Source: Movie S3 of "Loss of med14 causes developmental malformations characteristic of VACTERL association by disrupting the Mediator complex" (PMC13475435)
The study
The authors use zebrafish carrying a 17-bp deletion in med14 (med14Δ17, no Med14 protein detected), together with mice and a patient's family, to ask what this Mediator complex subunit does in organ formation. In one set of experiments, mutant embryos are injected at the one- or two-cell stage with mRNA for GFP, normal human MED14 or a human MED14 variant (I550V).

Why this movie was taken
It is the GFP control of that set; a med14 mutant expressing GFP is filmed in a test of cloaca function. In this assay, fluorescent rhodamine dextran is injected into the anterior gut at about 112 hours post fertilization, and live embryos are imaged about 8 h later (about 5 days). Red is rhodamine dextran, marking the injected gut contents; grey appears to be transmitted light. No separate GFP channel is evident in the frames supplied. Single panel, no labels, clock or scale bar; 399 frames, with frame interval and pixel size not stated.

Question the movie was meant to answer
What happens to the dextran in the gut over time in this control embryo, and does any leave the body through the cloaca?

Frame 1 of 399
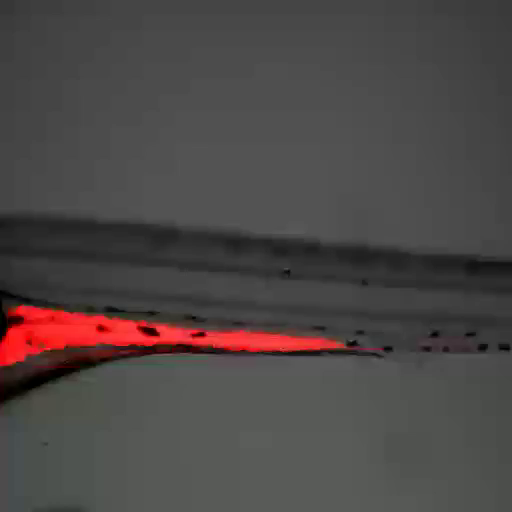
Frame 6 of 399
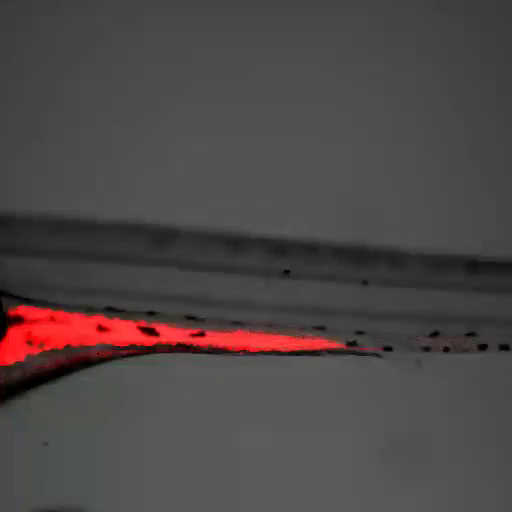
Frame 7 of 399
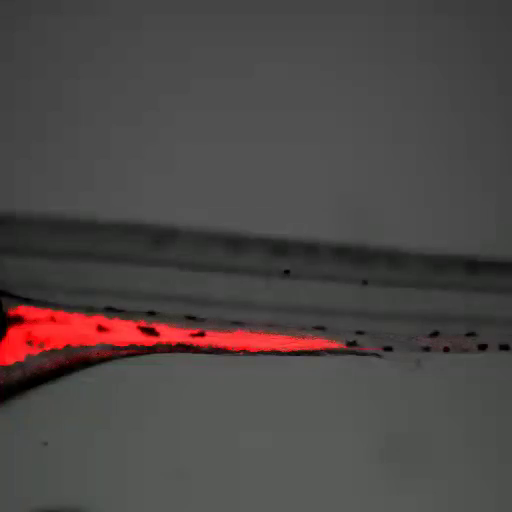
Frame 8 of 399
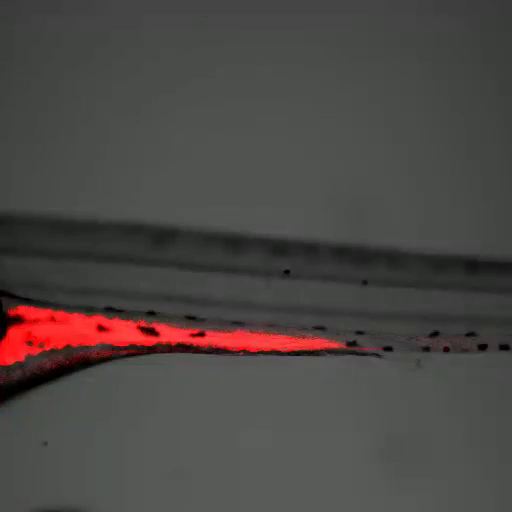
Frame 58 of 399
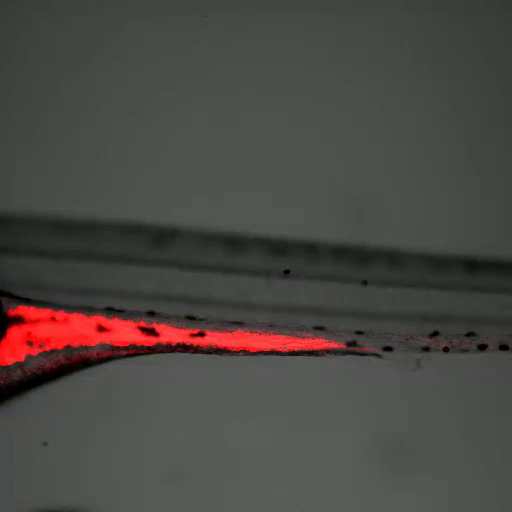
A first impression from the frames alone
The mutant gut shows no visible peristalsis, so retention may not be only an outlet defect. Seen: the dorsal and ventral borders of the dextran column, the ventral folds and the overlying pigment cells keep their places in all sampled frames, and no constriction travels along the wall. Known: retention can come from a shut outlet or from a gut that does not push, and zebrafish larvae with an unopened cloaca were reported to keep peristalsis (cited in the notes, PMC7426641). This study's wild-type movie shows contractions, as described in the notes. Inference: Med14 loss may also impair gut smooth muscle, enteric neurons or pacemaker cells, which would make this cloaca assay partly a motility assay. Anaesthesia, chronic distension or a short real filming time could also explain the stillness.

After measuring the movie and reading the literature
Fish lacking Med14 show a motionless hindgut
In three of three filmed zebrafish without working Med14 (one larva per movie) the dye-filled hindgut shows no detectable travelling contraction, whereas one normal fish and one mutant given normal human MED14 do contract; whether this is a gut defect, general sickness or filming conditions is untested.

The tests that would settle the cause cannot be run on these files: heartbeat or blood flow in the same larvae, matched anaesthetic, known frame intervals, and enteric-neuron or muscle staining. What follows is therefore a firm observation with an open cause.

The first reader saw no peristalsis in the GFP-injected med14 mutant. That is correct. I measured the width of the dye column along the gut in all decoded frames. In Movie S3 it varies by about 1% or less, with no travelling band. The same measurement finds contractions where they exist: the wild-type gut varies by 3-21%, with 13 events about 10 frames apart, and the mutant given normal human MED14 shows sloping bands anteriorly and pulses at the outlet. A regular synthetic wave of 0.1-0.2 px added to S3 is detected, and the file is a real time series.

In total, 3 of 3 non-excreting larvae (S2, S3, S5) show no travelling contraction and 2 of 2 excreting larvae (S1, S4) do, one larva per movie. Some measurements go the other way. S4's mid-posterior gut is nearly as quiet as the mutants', S5's tip varies by 3% with one small late patch, and a little dye creeps into the tip in S2 and S3. S4 shows only two anterior events, so if S3 was filmed at the same rate it might span only one or two. S2 matches S1 in frame count and format, which argues against short filming, but equal intervals are not proven.

The authors conclude from retention that Med14 is needed to open the cloaca, with anatomical support. They mention peristalsis only in wild type; I found no statement about the mutant. A closed outlet alone need not silence the gut: wild-type larvae blocked at the anus show repeated strong muscle calcium events, and slc20a1a knockdown larvae with an unopened cloaca kept peristalsis. So retention here may combine a shut outlet with absent propulsion.

A specific gut role for Med14 is not shown. The pictured 96-hour mutant is severely ill, and another med14 allele is described as arrested by day 2. Delay or illness could explain a gut that never started moving, and rescue by MED14 would restore health as well. A gut-specific defect is plausible because med24 mutants have fewer enteric neurons and delayed motility, which makes this, at most, a new case of a known kind. Movement in healthier, unanaesthetised mutants would refute the motility reading; stillness in larvae with a normal heartbeat would support it.

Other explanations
1) Gut-specific motility defect (enteric neurons, interstitial cells, muscle), about 0.2. For: med24 (lessen) mutants have fewer enteric neurons and delayed motility (review); Fig. 6 lists neuron genes and a striated-muscle term among reduced genes. Against: striated is not gut muscle, RNA was whole-embryo at 48 hpf, and there is no gut data. 
2) Filming artefact (short real time, deeper anaesthesia), about 0.15. For: intervals unstated; S1 and S4 have rhythms of 10 and about 200 frames, so sampling probably differs; if S3 was filmed like S4 it spans only about two S4 intervals; published bolus-linked calcium events are 175 +/- 105 s apart. Against: S2 shares frame count, image size and scale-bar position with S1, which shows 13 events; S5 (798 frames) is longer than S4 (662). Equal intervals are not proven. 
3) Closed outlet with secondary stillness from distension, about 0.12. For: blocked cloacae in Fig. 1D,E. Against: wild-type larvae blocked at the anus with agarose had repeated strong calcium events; slc20a1a knockdown larvae with unopened cloaca kept peristalsis. Those blocks were brief or in different genotypes. 
4) Dye outside a normal lumen, or a dead larva, about 0.08. For: red haze in S2 muscle; sick 96 hpf mutant. Against: sharp folded borders of the column in S3. Not excluded.

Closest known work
Nearest: PMC7859111 (opened, passages), a review citing Pietsch 2006 and Uyttebroek 2016: zebrafish med24 (lessen) mutants have fewer enteric neurons, disturbed interstitial cells and delayed onset of motility. Same: loss of a Mediator subunit with poor gut motility. Left as new: the same kind of stillness with med14 loss, in 3 larvae, cause untested. The primary papers were not opened. 
PMC4400641 (opened, passages): med14 logelei mutant; no motility test in the passages found. 
PMC4640375 (opened, passages): med14 in skeletal neural crest; enteric neurons only as background. 
PMC7426641 (opened, passages): slc20a1a knockdown, unopened cloaca, peristalsis unchanged; opposite motility outcome. 
PMC8821699 (opened, passages): normal larval rhythms; strong events when the anus is blocked. 
PMC5130169 (abstract only): ret mutants, absent intestinal neurons and reduced peristalsis.

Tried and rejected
Frozen or repeated frames: rejected. Stage drift: small, at most about 1.3 px. First patch-tracking script failed, redone. Bright rims in SD maps looked like wall motion, but the width kymograph shows nothing travelling; taken as edge or compression flicker (inference). Slow width drift in S3 gives a spurious 126-frame period. Blood flow as a sign of life: inconclusive. Dye brightness: saturated, not used.

